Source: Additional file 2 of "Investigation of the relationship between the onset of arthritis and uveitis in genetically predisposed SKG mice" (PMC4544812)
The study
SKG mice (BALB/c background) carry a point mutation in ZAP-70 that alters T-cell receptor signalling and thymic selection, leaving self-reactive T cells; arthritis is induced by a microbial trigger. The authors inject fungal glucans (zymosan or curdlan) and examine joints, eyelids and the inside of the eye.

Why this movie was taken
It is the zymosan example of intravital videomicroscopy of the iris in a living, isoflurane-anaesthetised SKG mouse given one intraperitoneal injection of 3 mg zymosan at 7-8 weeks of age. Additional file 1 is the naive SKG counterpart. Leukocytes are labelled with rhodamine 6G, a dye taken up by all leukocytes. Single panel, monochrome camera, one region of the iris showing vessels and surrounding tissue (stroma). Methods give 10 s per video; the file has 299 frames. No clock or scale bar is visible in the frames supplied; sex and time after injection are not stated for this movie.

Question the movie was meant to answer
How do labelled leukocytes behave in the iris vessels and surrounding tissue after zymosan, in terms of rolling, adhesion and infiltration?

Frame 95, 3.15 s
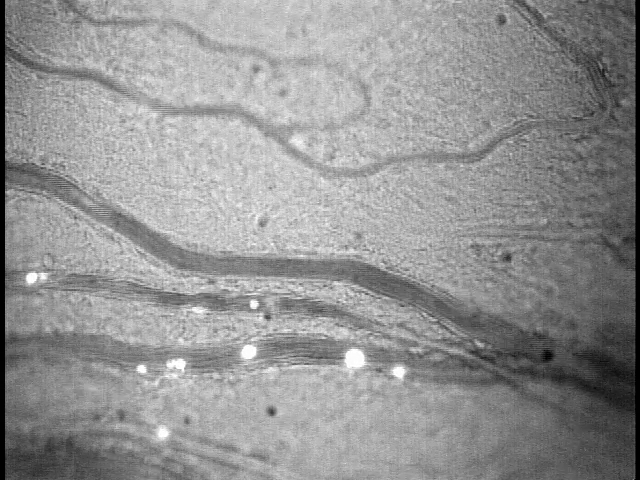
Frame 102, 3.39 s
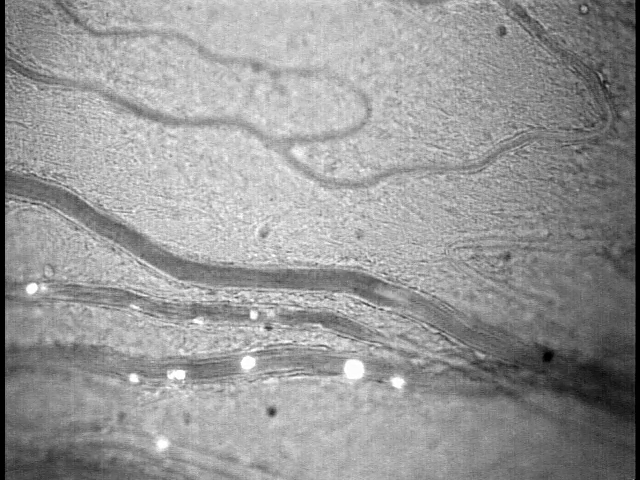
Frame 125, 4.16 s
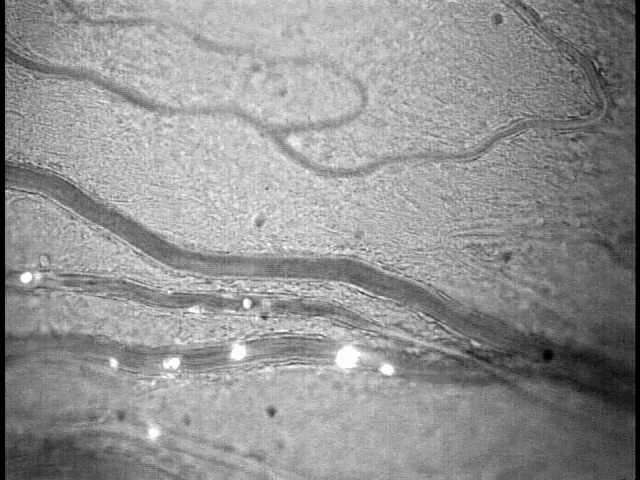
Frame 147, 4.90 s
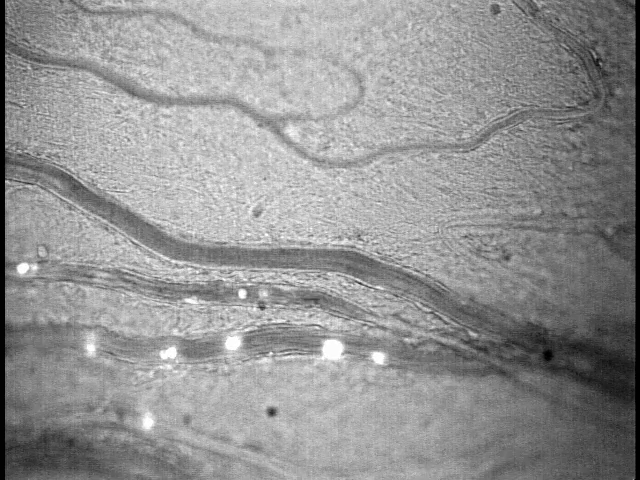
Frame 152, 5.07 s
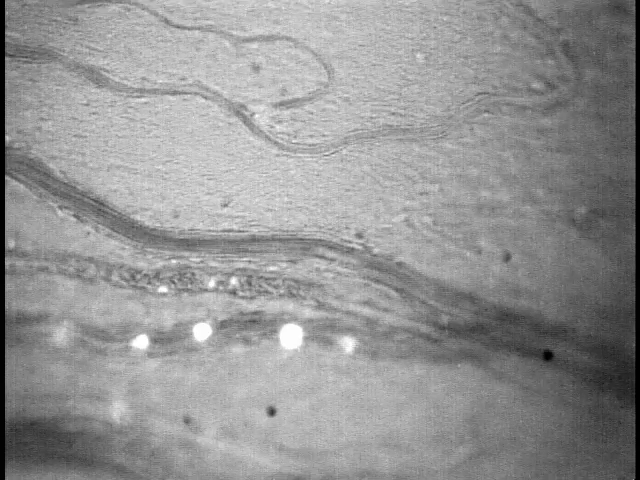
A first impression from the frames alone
The roller that reached the fixed cell appears to keep creeping over or around it. Seen: at 2.55-3.15 s the two cells sit side by side along the vessel axis. By about 5.7-7.4 s the line joining them is oblique, and by 8.4-9.4 s they are stacked across the vessel, with the brighter round cell on the lumen side of the mottled fixed one. The notes say the second cell came to rest; its position relative to its partner seems to keep changing. Inference: it may crawl or roll very slowly on the fixed leukocyte, or pass around it on the curved vessel wall, much more slowly than rollers on endothelium. Established: leukocytes can bind one another through PSGL-1 and L-selectin. A focus change near 8 s contributes to the late appearance, but the turn is already under way before it.

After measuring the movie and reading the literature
A rolling leukocyte slowly swings past a stuck one
In one vein of one mouse iris, a white blood cell that rolled up to a stuck white blood cell did not stop there: it stayed beside it and swung around or over it through roughly 100-110 degrees in six to seven seconds; whether the two cells were really bonded was not tested.

In the lower venule of this zymosan-treated iris one mottled leukocyte is stuck to the wall and keeps its place from the first frames. A round, brighter cell rolls leftward, as the other rollers do, and reaches it by about frame 95. The first reader said the newcomer then keeps moving over or around its partner. For this one pair, that is right. What holds it there cannot be tested: the movie has no depth and no blocking experiment.

I registered frames to the wall and split the bright pair into two bodies. The line joining them lies along the vessel until frame 108, then reaches 20 degrees by frames 136-150, 38 by 184-196, 88 by 229-236 and 101 by 271-286. The centres stay 7.3-8.2 pixels apart, about one cell diameter. The newcomer ends slightly downstream of the stuck cell, so it has passed it. Other thresholds give the same course.

The main objection is focus. The turn from 10 to 38 degrees occurs while the wall stays equally sharp, at 11.5 (8.4-14.4) and then 14.7 (11.9-17.6) degrees per second, so the movement is real. The fastest part, frames 202-236, coincides with a change of focal plane, so I do not use its speed to argue mechanism, and the final angles are approximate.

Was it held? One of two cells that reached the stuck cell stayed; the other swept past in frames 80-83. The newcomer averaged about 2.3 pixels per second along the vessel, against 4.7-8.6 for four other rollers there and 27 for the passing cell. Against this, one of those rollers slowed to a similar pace late in the movie, and other cells sat side by side and parted. Adhesive contact is therefore likely rather than shown, at about 60%. Rolling on the partner's surface, a doublet swinging on one anchor, and slow rolling on endothelium steered by a neighbour remain open.

The naive movie has almost no bright cells, so the event cannot be looked for there.

The source paper counts rolling, adherent and infiltrating cells and describes leukocyte-endothelium interactions. Leukocytes rolling on other leukocytes is well established, and the nearest paper I opened shows it in vitro, with rolling clusters in mouse venules. Likely direct precedents could not be opened. What remains new is the measured time course of a single swing past a stuck cell in an iris venule: a real but modest new case of a known kind.

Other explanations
(1) R rolls on endothelium alongside L, merely steered or blocked by it, no bond: about 35%. For: one-diameter sideways shift; roller B is as slow late on; cells in this venule sit side by side without staying together (R beside roller U in frame 1 and separate by 52; a small cell near U at 78 and gone by 95; a check, partners were rolling, not fixed). Against: constant spacing for over 6 s. Not excluded.

(2) Rigid doublet swinging on L's anchor, about 30% (a form of adhesive contact). L's mottling is too saturated to show whether L itself turned.

(3) Focus or registration artefact for the whole turn, about 4%. The angle needs no registration; it rises at steady wall focus in frames 112-196. But focus may distort the fast phase, and saturated glow enlarges R late.

(4) Eye rotation or parallax, about 1%: drift of about 35 px implies a tilt of order one degree (estimate, no scale bar).

(5) Two lobes of one cell, under 2%: the bodies start 14 px or more apart.

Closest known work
Nearest: PMC5437312 (opened). In vitro, flowing neutrophils tether to and roll on neutrophils already rolling on P-/E-selectin through L-selectin-PSGL-1; leukocyte clusters rolling in mouse cremaster venules are also imaged. Same: leukocyte-on-leukocyte interaction under flow. Differs: tissue, a free or rolling partner rather than a stuck one, no angle over time. Left as new: only the time course of one swing past a stuck cell in an iris venule.

PMC6527602 (opened): review of secondary tethering and rolling between bystander and adherent leukocytes, citing Alon 1996.

PMC8113856 (opened): review; secondary capture by a rolling or arrested neutrophil.

PMC3281875 (opened): flow around an adherent neutrophil with a tumour cell at five relative positions; same geometry, other cell type, in vitro.

PMC3392808 (opened): same iris method, standard counts.

Tried but not in the open collection, so not tested: PMC2121073, PMC1304288, PMC2195913.

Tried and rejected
- My earlier wording that the 45->88 deg phase lies in a clean run: withdrawn. It is free of motion blur, but the wall's focus changes during it. The overall sharpness trace and its r = -0.11 with the residual angle missed this.
- Mechanism from the rate peak (free hinge versus second attachment): dropped for the same reason.
- 'Slower than rollers' kept only as track means (5 others); roller B's late slow stretch goes against it.
- Two-disk fit failed: one disk locked on wall texture.
- Thresholds 185 and 205 picked up wall pixels before about frame 135; 205 agrees afterwards.
- Stromal control patches: lower one locked on the camera's fixed dust spot, upper one matched poorly in defocus. The dark-dot patch moved at most about 1.5 px relative to the wall in well-matched frames.
- Notch tracking on L: not decisive, saturated.

